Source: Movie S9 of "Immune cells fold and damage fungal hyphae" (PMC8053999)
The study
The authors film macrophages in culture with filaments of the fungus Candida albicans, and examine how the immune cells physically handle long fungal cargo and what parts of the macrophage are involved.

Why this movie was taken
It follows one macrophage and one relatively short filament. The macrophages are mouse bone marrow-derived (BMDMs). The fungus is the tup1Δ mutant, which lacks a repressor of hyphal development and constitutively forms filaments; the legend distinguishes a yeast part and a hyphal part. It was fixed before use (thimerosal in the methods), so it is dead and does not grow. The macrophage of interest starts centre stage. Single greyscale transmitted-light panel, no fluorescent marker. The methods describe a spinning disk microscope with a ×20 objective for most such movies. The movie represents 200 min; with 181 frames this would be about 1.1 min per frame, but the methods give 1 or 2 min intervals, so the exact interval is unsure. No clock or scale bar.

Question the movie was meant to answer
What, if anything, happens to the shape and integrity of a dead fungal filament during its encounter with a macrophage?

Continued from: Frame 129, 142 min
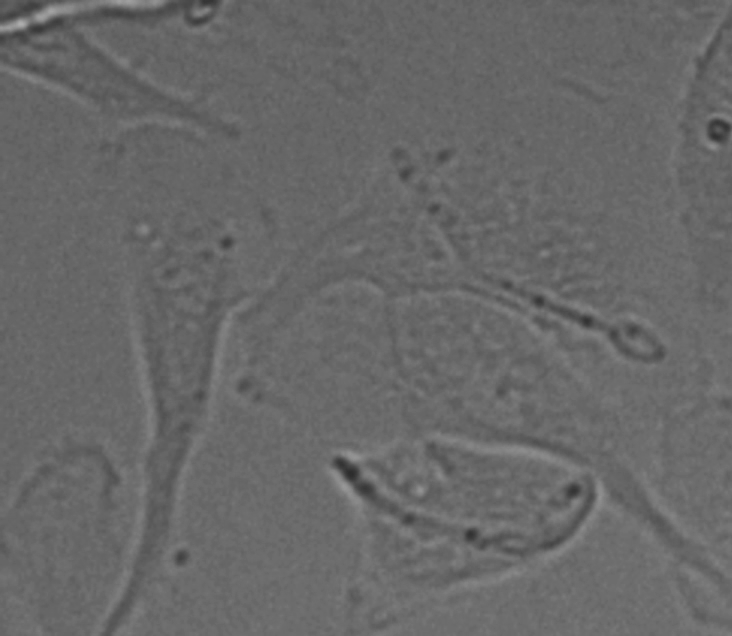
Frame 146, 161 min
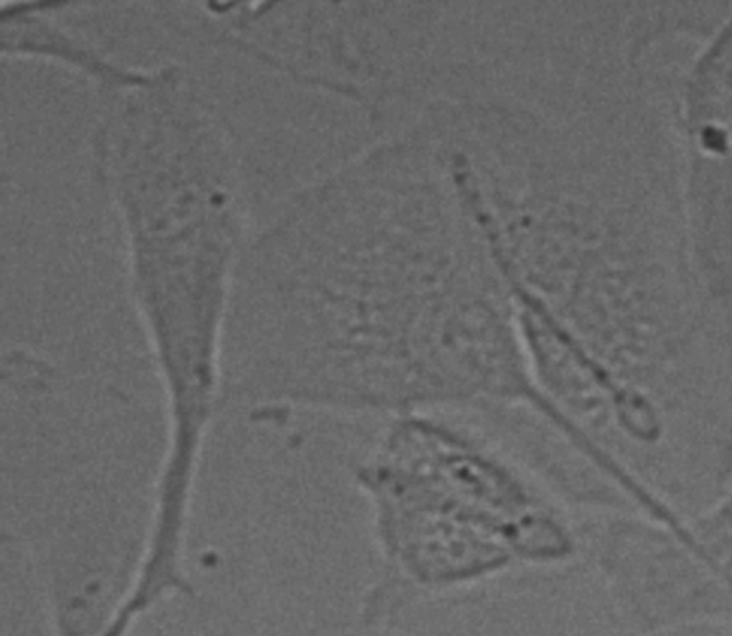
The macrophage closes its hooked filament into a tight fold and, between about 156 and 158 min, the outer yeast compartment breaks away from the rest. From 142 to 151 min the bend tightens only slightly. At about 152–153 min the outer compartment swings abruptly inward, but its near end still meets the far pole of the inner compartment until about 156 min. A gap then opens. The distance from the outer compartment's main granule to that pole, nearly constant throughout the bending, grows about 1.6-fold by 160 min, more than the compartment's own length. Tilt can shorten a projected distance but could not stretch it this far, so the junction has failed. A thin unseen strand of wall could still link the pieces.

The inner compartment now ends as a free, pointed pole, which fills the host's bulge, while the outer compartment lies back along its side. The hypha keeps its length to the inner compartment, so the break is at the narrow junction between the two yeast-like compartments.

The host shortens as the cargo folds, consistent with actomyosin contraction overloading this hinge. The adjoining macrophage's tail thins and separates from that corner at about the same time, which weakens the idea of an outside tug.

The second filament opens to nearly straight by 154 min, with a continuous outline, so both arms are probably hypha and its earlier bend was largely reversible.

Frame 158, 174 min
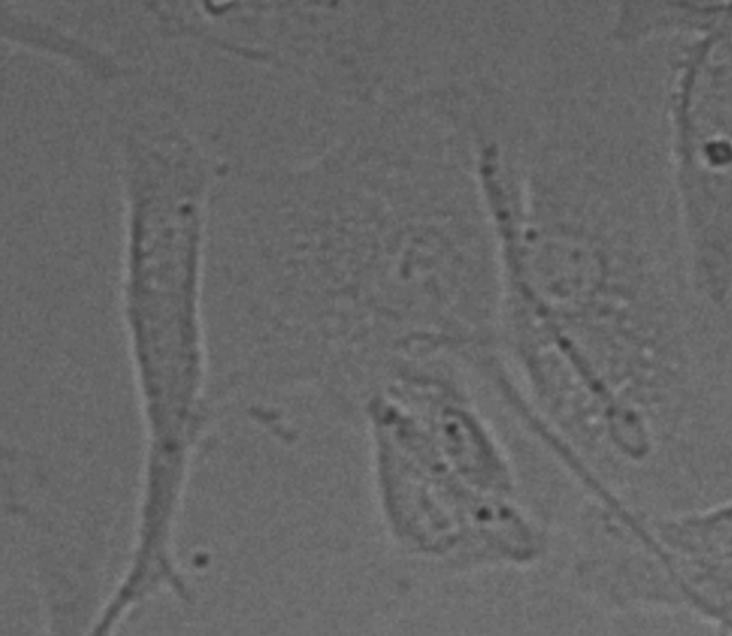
The macrophage now moves two fungal pieces inside one cell: it turns the hypha and slides the detached outer yeast compartment along it. From 161 to 174 min the hyphal rod swings some 20°. The distance from its tip to the inner compartment's granules stays constant, so the rod itself is not shortening or breaking. The outer compartment turns with it at a similar acute angle, but its main granule moves away from the inner compartment by about a quarter and closer to the hyphal tip. Slippage of this kind fits separate pieces better than a hairpin still joined at its hinge. Their shared rotation probably means that they lie packed in one tight phagosome or in closely apposed ones, which the movie cannot separate.

The host's pointed bulge, still occupied by the free pole of the inner compartment, becomes less prominent as the cell narrows along the cargo, probably as cortical tension redistributes.

The second filament stays continuous and nearly straight, turning only slightly with its host, so its earlier fold has not returned.

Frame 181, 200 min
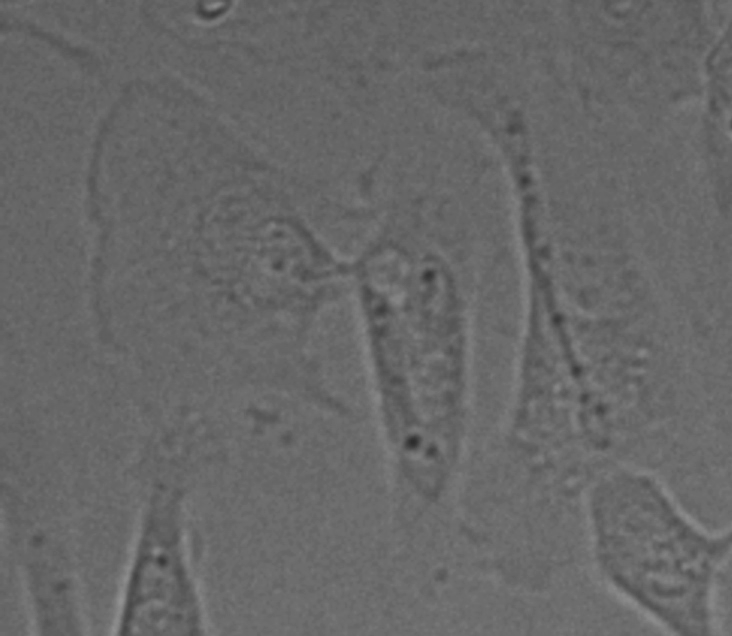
The macrophage aligns both fungal pieces with its own long axis and keeps sliding the severed outer yeast compartment away from the break. The hyphal rod turns by a little over 20°, mostly by 191 min, while its length to the inner compartment hardly changes, so hypha and inner compartment remain one piece. The host narrows into a spindle with the inner compartment's free pole at its tapered end, probably as its cortex tightens around the stiff cargo.

From 187 to 200 min the outer compartment's main granule moves to nearly twice its distance from the inner compartment's granules and passes the hyphal tip. It ends about a third farther away than when the joined filament was extended at 81–122 min. A tilted arm flattening out cannot explain that, because the two would then exceed their joined length, so this later slide supports the break at 156–158 min. The movie therefore ends with a short filament folded and severed, both parts retained by the macrophage.

A neighbour's strand collapses beside the host between 179 and 183 min, probably by elastic recoil, without an abrupt cargo shift. The thin macrophage crawls away, still tethered to the host. The second filament stays nearly straight.

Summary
Macrophages bind fungal walls and spread actin-driven membrane around them; this stiff, dead filament cannot grow or move itself. It is a short hypha joined to an inner and an outer yeast-like compartment. It settled by 8 min with a slight resting kink, drifted against the central macrophage at 11 min, and began to be engulfed from its yeast end at 14 min. By 23–24 min it lay mostly or wholly inside the cell, still gently curved, though sealing of the phagosome was never shown.

The macrophage then reshaped its cargo in bouts. The outer yeast compartment turned past straight to the opposite side of its resting kink mainly by 64–69 min, and the arc held until about 129 min. It closed to a hook by 142 min and, after another pause, swung abruptly inward at 152–153 min. At about 156–158 min the outer compartment parted from the inner one. It then slid along the hypha, both pieces staying in the cell until 200 min. The host rounded and shortened as folding advanced, consistent with actomyosin contraction, although the machinery is unlabelled here. In other work, macrophages assemble actin rings around hypha-containing phagosomes, and actin inhibitors reduce folding (PMC10581180). A neighbouring macrophage took up a second filament, folded it sharply by 63 min, and later held it almost straight.

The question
The filament is bent and then broken. A slightly kinked filament at 12 min is an arc at 122 min, a hook at 142 min and a tight fold at about 156 min. A dead filament cannot bend by growth, and the bending followed uptake, so force from the macrophage is the best explanation; wall weakening may have helped.

Integrity fails at one place, the narrow junction between the two yeast-like compartments. While the filament bent, the outer compartment's main granule stayed at a nearly constant distance from that junction. From 156 min this distance grew, reaching about 1.6 times by 160 min and nearly three times by 200 min. The inner compartment was left with a free, pointed pole. The hypha and inner compartment kept their length and remained one piece. Unlabelled, single-plane images cannot exclude a thin remaining strand of wall, or show how the wall failed.

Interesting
1. Folding came in bouts separated by long pauses, and the break followed within about 5 min of an abrupt swing. The macrophage may build tension until the hinge yields, or contract intermittently. I am fairly sure of the timing, unsure of the cause. Image actin and myosin II reporters during folding, and inhibit myosin.

2. The second filament was folded by 63 min, probably to 30–50° by about 70 min, then opened gradually to nearly straight by 154 min without visible breakage. Its bend lay within the hypha. The wall may spring back when pulling eases, or a partial fracture may act as a hinge. I am fairly confident of the reversal, assuming both arms are hypha, as their constant lengths suggest. Label the wall, follow it in three dimensions, then release the filament and examine the bend by electron microscopy.

3. The first filament bent and broke at the same narrow junction that held its resting kink, whereas the second survived a sharp fold in its hypha. Constricted junctions may be mechanical weak points. I am fairly sure of the site, but two filaments cannot establish a rule. Measure bending stiffness and breaking load along isolated filaments, and compare break sites in labelled filaments with and without such junctions.

